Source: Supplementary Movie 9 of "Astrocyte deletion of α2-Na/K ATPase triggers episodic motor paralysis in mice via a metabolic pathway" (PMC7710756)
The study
The authors delete the ion pump α2-Na/K ATPase, mutated in familial hemiplegic migraine, from mouse astrocytes (mGFAP-Cre) and examine behaviour, brain activity and metabolism.

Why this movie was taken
It comes from repeated 90-min imaging of unanesthetized, head-fixed mice, without deliberate stimulation. A knockout carrying Thy1-GCaMP6f (neuronal calcium sensor) is viewed through a clear window on the intact skull, spanning olfactory bulbs to superior colliculus. Left: total hemoglobin (Tot. Hgb) from reflected light, change in µM, colour bar just beyond ±30. Middle: neuronal calcium (Neur. Ca), ΔF/F, about ±0.8, corrected for hemodynamics. In both, red is above and blue below the mean-normalized level, white near zero. Right: EEG from a right-hemisphere screw, in volts, drawn progressively along a time axis. The printed label (sCSD5) is the authors' recording name. Playback is 10x real time; no clock or spatial scale bar; the axis exponent is hard to read.

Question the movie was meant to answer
How do cortical hemoglobin, neuronal calcium and right-hemisphere EEG behave over time, and where across the two hemispheres does any change occur?

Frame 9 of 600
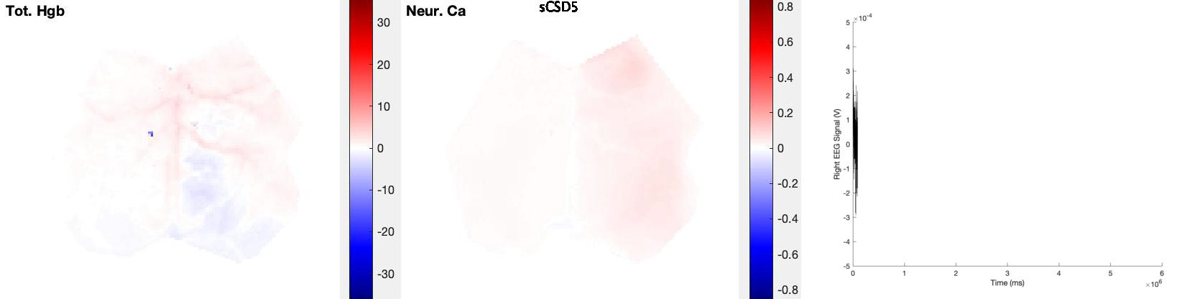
This is the dorsal cortex of an awake mouse, seen through intact skull, with neurons, astrocytes and blood vessels working as one unit. Firing neurons admit calcium, which GCaMP6f reports mainly from excitatory cells, and release potassium and glutamate. Astrocytes normally help clear both: their α2-Na/K ATPase takes up potassium and maintains the sodium gradient that drives glutamate uptake; mice with reduced α2 clear both more slowly (PMC4967947). Active tissue also dilates its arterioles, so total hemoglobin tracks local blood volume. With astrocytic α2 deleted, clearance should have less reserve, and the recording asks whether unstimulated cortex stays stable or tips into abnormal excitation, and whether blood volume follows.

For now, the cortex shows no focal or spreading event. Neuronal calcium is near its reference on the left and a few percent above it across the right hemisphere, most clearly at the front. Each signal is rescaled over the whole recording, and in a comparable setup each pixel is also detrended (PMC5648115), so this broad offset need not mean present hyperactivity. Blood volume deviates only weakly, slightly high along the midline and branching surface vessels and slightly low in right posterior-medial cortex. The right-hemisphere EEG fluctuates by roughly two divisions either side of zero, so cortex there is electrically active, but this compressed trace is too short to judge its rhythm.

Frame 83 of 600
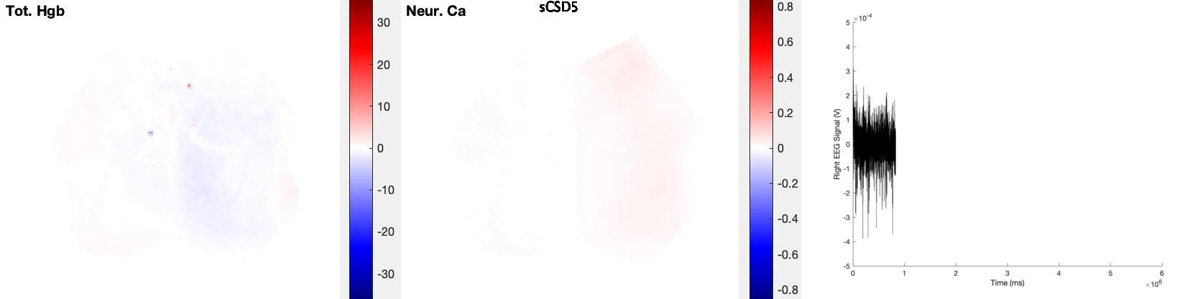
The cortex stays in its resting regime, with no site igniting and no wave, but abrupt hemodynamic surges punctuate it. With 10x playback the axis is in 10⁵ ms, so about 1.4 minutes have passed. Near 9, 20, 32 and 65 seconds, hemoglobin jumps by 2–3 µM along the midline and surface vessels, and the earlier surges reach right lateral cortex. Within two or three seconds each gives way to a brief loss over both hemispheres, deepest in right medial cortex. Large negative EEG deflections fall close to several surges, so movement or arousal that shifts systemic pressure probably drives them. Blood volume then settles near its mean, about 1 µM low in right medial cortex.

Neuronal calcium rises faintly on both sides, by under 1%, as the hemoglobin falls. That could be arousal-linked firing, but residual hemodynamic crosstalk would also produce this opposite sign. The broad right-hemisphere elevation fades slowly without a focus or moving edge, which favours a processing offset or slow drift over local hyperexcitability. The EEG keeps a fairly steady envelope with no sustained suppression. Despite α2 loss, ion and glutamate clearance therefore seems adequate for ordinary activity so far, though neither is measured here.

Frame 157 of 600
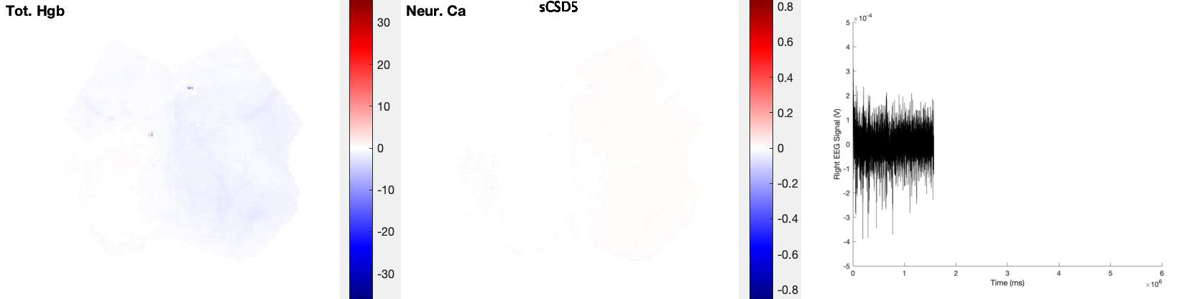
The cortex remains in its resting regime, with no site igniting and no wave crossing either hemisphere, about 2.6 minutes in. Neuronal calcium on the right fades slowly and almost uniformly toward its reference, the frontal part losing its slight excess along with the rest. Right-hemisphere EEG amplitude does not fall in step, and large negative deflections become rarer, so quieter firing is a weak explanation. Sensor bleaching should also affect the left, which stays flat; a tilt left by detrending each pixel over the whole recording fits a steady, one-sided slope better.

Right-hemisphere blood volume stays about 1 µM below its mean, and the deficit extends to lateral cortex, while the left stays closer to its mean. Near 2.4 minutes (146 seconds), a patch of right lateral cortex loses about 2 µM more for several seconds and recovers. The patch shows no calcium surge and no large EEG deflection precedes it, so brief local vasoconstriction, a movement effect or spontaneous vessel tone could explain it. The wider, fluctuating deficit without a calcium counterpart probably reflects vessel tone, arousal or the same slow tilt.

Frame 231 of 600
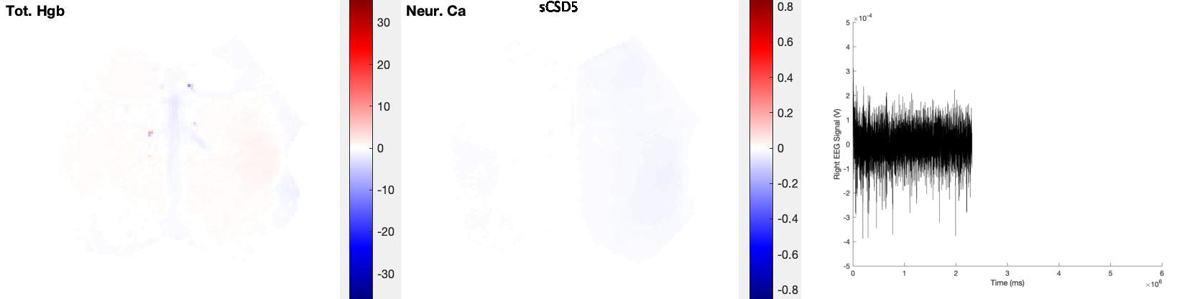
The cortex still shows no ignition or spreading wave, about 3.9 minutes in. Neuronal calcium in the right hemisphere drifts through its reference to slightly below it, almost uniformly and a little more in lateral cortex, while the left barely changes. Right EEG keeps its envelope, so the neurons have probably not fallen silent; a detrending tilt or slow drift still fits better.

Right-sided blood volume loses its deficit, but near 224 seconds right lateral cortex again drops by about 2 µM, in the same patch as before, and recovers within several seconds. A large negative EEG deflection precedes this loss by about three seconds. Calcium in the patch does not surge, so movement, or a brief constriction linked to whatever produced the deflection, is likelier than a spreading event. Both hemispheres then rise slightly above their means, the left first and then right lateral cortex, while the midline, probably the sagittal sinus, and a nearby vessel stay slightly low. Without a calcium rise, arousal or spontaneous arteriolar dilation is likelier than neuronal drive for that small gain.

Large deflections near 168 and 200 seconds have no such vascular counterpart, so the link is not constant.

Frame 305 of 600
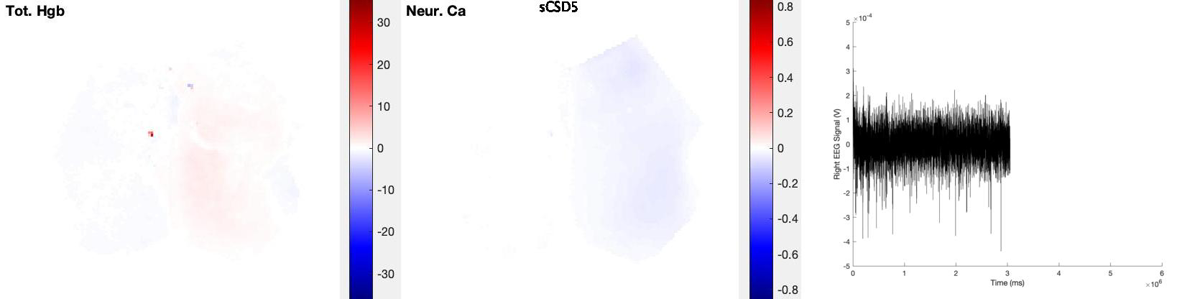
The cortex is developing a lateral asymmetry in blood volume but still shows no spreading wave, about 5.1 minutes in. Near 271 seconds, right lateral cortex briefly loses about 2 µM of hemoglobin in the patch that dipped before, again about three seconds after a large negative EEG deflection and without a calcium surge. The repeat in one place suggests a local vascular response to a recurring brain or movement event, though the movie cannot say which. Right medial cortex then fills, the rise extends frontally and laterally, and it persists at 1–2 µM while the left ends near its mean. A surface vessel stays nearer its mean than the tissue around it, so small parenchymal vessels probably contribute most.

Right neuronal calcium sinks further, still diffusely, at nearly the same rate as before. Right medial hemoglobin climbs slowly beneath its faster swings. Slow, opposite slopes confined to the right fit detrending of each pixel over the whole recording at least as well as silencing or progressive dilation, and the right EEG envelope persists.

The EEG's deepest negative deflection so far arrives near 288 seconds, but ordinary activity follows it, with no suppression and no dip in the lateral patch.

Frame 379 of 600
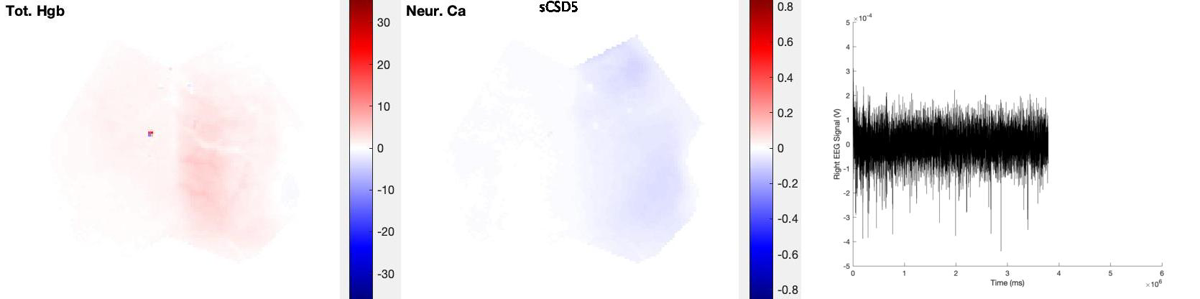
Right medial cortex keeps its displayed excess of blood volume, about 1–3 µM, and the cortex still shows no spreading wave, about 6.3 minutes in. Near 342 seconds, right lateral cortex again loses several µM of hemoglobin in a sharply confined patch while medial cortex stays filled; most of the patch recovers within about five seconds. A large negative EEG deflection precedes the loss by two or three seconds, as before the two previous dips at this site, so the pairing is unlikely to be chance. Movement could drive both, or the deflection could mark activity that constricts local vessels. Neuronal calcium shows no surge there and EEG activity continues, which argues against a spreading depolarization.

Blood volume then rises across both hemispheres, by under 1 µM on the left and more in right medial cortex, where fine branching vessels now stand out. This bilateral rise suggests a shared influence such as arousal, added to the slow right-sided slope. Right calcium sinks slightly further along its steady slope, best explained by a detrending tilt or drift because the EEG envelope is preserved. The left dips by well under 1% exactly as its hemoglobin rises, which suggests residual crosstalk there.

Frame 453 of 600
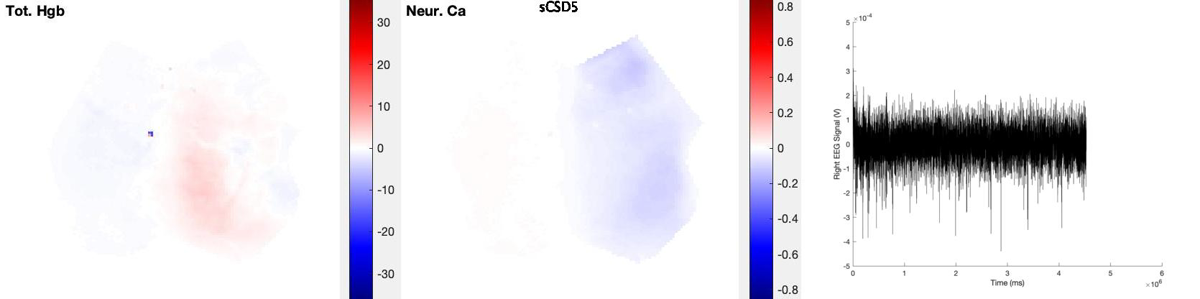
Cortical blood volume behaves as three components: a shared one that rises and falls across both hemispheres within tens of seconds, a persistent excess in right medial-posterior cortex, and brief losses in one right lateral patch. By about 6.7 minutes, left cortex and the frontal and lateral right have lost their filling. They partly refill and empty again twice by about 7.5 minutes, while right medial-posterior cortex stays 2–4 µM above its mean. The shared swings fit changing arousal or systemic pressure; the residue fits sustained local dilation or the slow processing tilt, with no sign of astrocytic cause either way.

Near 408 seconds, the lateral patch empties by about 2 µM for several seconds, two or three seconds after a large negative EEG deflection. That is the fourth such pairing at this site. Neuronal calcium does not surge, and ordinary EEG activity follows, so no wave or suppression appears.

Right calcium sinks a little further without rebounding when hemoglobin falls, which weakens crosstalk as the cause of its slope. The left's faint swings mirror its hemoglobin with opposite sign, so residual crosstalk probably explains them there.

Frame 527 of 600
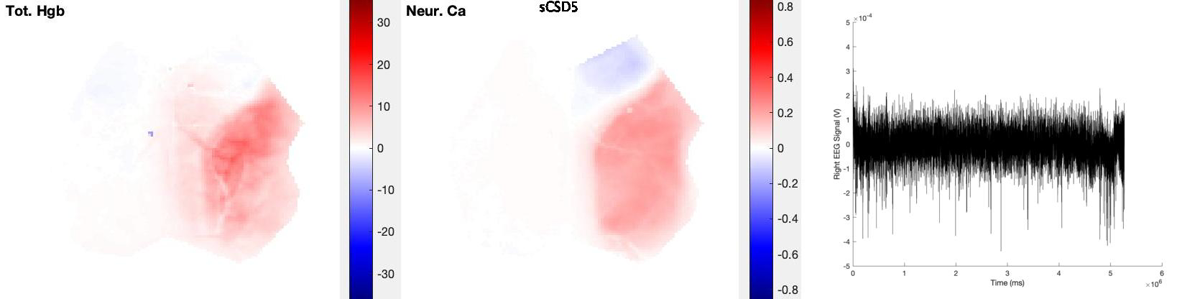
Right cortex has tipped into a spreading depolarization. Just beforehand, near 457 seconds, the lateral patch empties briefly once more after an EEG deflection. From about 475 seconds, neuronal calcium surges at the posterolateral edge of the field, so the true origin may lie outside view. A sharp front then engulfs neighbouring cortex medially and forward, leaving sustained calcium elevation of 0.1–0.2 ΔF/F behind it. The anterolateral corner lights separately near 505 seconds, before the visible front joins it, so the wave probably also runs lateral to the window. If the field is about 1 cm across, as in a comparable setup (PMC5648115), the front moves at roughly 4 mm/min, within the usual 3–5 mm/min (PMC6734429). Frontal right cortex and the left hemisphere are not invaded. Depolarized neurons probably release potassium and glutamate that recruit their neighbours; without α2, astrocytes would clear both less well, though this movie has no control.

As large EEG deflections cluster from 480 seconds, hemoglobin first steps up on both sides, a shared arousal or movement response. The wave's own filling follows calcium by about 10 seconds, with a small deficit along its anterior border, and peaks near 10 µM, most anterolaterally, while posterior filling eases. The EEG shifts negative by about half a division, then rebounds and broadens; movement or seizure activity could contribute, and lasting suppression is not yet evident. About 8.8 minutes have passed.

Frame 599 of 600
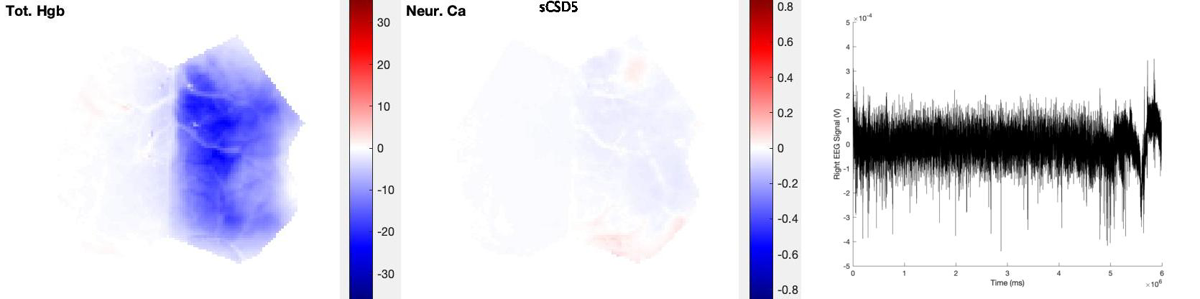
Spreading depolarization finishes crossing right cortex, and the tissue enters recovery with probably constricted vessels. The calcium front reaches frontal cortex within about 12 s and peaks there near 0.4 ΔF/F, two to three times higher than posteriorly, while earlier-invaded cortex fades. By about 10 minutes calcium is near or slightly below its reference. That reference lies above the pre-wave level, so roughly a tenth to a third of the surge may remain, depending on region. Posterior calcium rises faintly again as hemoglobin bottoms out, possibly imperfect hemodynamic correction. Left cortex is never invaded, so within view the wave stays in one hemisphere.

Vessels reverse roughly in the wave's order: hemoglobin crosses zero posteriorly and laterally near 545 s and frontally near 573 s. It falls 15–19 µM in medial cortex but about 5–14 µM laterally and frontally, with a slight left medial dip. A branching set of posterior surface vessels, probably arteries, empties first and ahead of surrounding tissue, while other large vessels, probably veins, lag. Constriction therefore seems to involve surface arteries as well as small vessels, restricting supply while pumps restore ion gradients. Right medial and posterior cortex begin to refill slightly in the last 10 s.

The EEG makes its main negative shift, about 0.2 mV near 560 s, during frontal depolarization, then swings 0.1 mV positive with a somewhat narrower fast envelope and falls back near zero by the end. The screw probably samples late-invaded tissue; its fast activity appears reduced, so calcium recovery need not mean normal firing, though filtering may shape the rebound.

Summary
In awake cortex, firing neurons release potassium and glutamate, which astrocytes help clear using the α2-Na/K ATPase deleted here, while vessels adjust blood supply. The axis is in 10⁵ ms, so the movie spans 10 minutes.

For nearly 8 minutes, cortex stayed in its resting regime: EEG continued and hemoglobin fluctuated by a few µM. One right lateral patch briefly lost about 2 µM six times, five of them two to four seconds after a large EEG deflection. Right calcium appeared to drift down and right medial hemoglobin up, but these slopes are probably a processing tilt: the displayed signals have almost no linear trend over the whole recording, so a large late event forces an opposite earlier slope.

From about 475 seconds, a spreading depolarization entered at the right posterolateral edge and advanced at roughly 4 mm/min if the field is about 1 cm across. It reached frontal cortex about 12 s after frame 527. Hemoglobin dipped slightly at the anterior border, rose by up to about 10 µM some 10 s behind calcium, then fell to 15–19 µM below its mean in medial cortex. Calcium had mostly recovered by 10 minutes. EEG shifted negative, then positive with a somewhat narrower fast envelope, and returned near zero. Impaired astrocytic clearance probably lowered the threshold, as in mice carrying a migraine mutation of α2 (PMC3121757), but neither clearance nor a control is shown.

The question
The movie answers the question clearly for one event in one mouse. Without deliberate stimulation, a spreading calcium surge crossed right cortex and never invaded the left. Right hemoglobin rose after calcium and then fell deeply, with only a slight left medial dip. Right EEG showed a slow negative shift, then a positive rebound.

Frames 9–453 show resting cortex, frames 454–527 the entry and advance of the wave, and frames 527–599 its completion and the vascular reversal. The answer is partial for origin, which may lie outside view, and for EEG, which has no left comparison and may be filtered. Detrending also hides any true slow change before the wave; two companion recordings with early waves show the opposite slopes afterwards, as this account predicts. Full recovery of blood volume, event frequency and dependence on α2 loss are not shown.

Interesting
First, the right lateral patch that emptied repeatedly lies beside the edge where the wave later appeared. The EEG deflections before most dips could be abnormal discharges that constrict local vessels, or movement affecting both signals. I am confident of the repeats, moderately of the EEG link, and unsure of any connection to the wave. Simultaneous body video and raw EEG at higher time resolution, in knockouts and controls, would test this.

Second, calcium mostly recovered while hemoglobin remained deeply low. A branching set of surface vessels, probably arteries, emptied before the tissue around it, and other large vessels lagged. Arterial and small-vessel constriction could limit oxygen during ion-gradient restoration. I am confident of the mismatch, moderately of its vascular site, and unsure of oxygen shortage. Two-photon vessel imaging with oxygen and blood-flow measurements, in knockouts and controls, would test this.

Third, calcium peaked two to three times higher frontally, and faint residues remained there and at the posterior rim. Regional differences in calcium clearance or sensor expression could explain this; imperfect hemodynamic correction might contribute, because posterior calcium rose again as hemoglobin bottomed out. Confidence is low. Repeated events, expression maps and local potassium recordings would separate these.

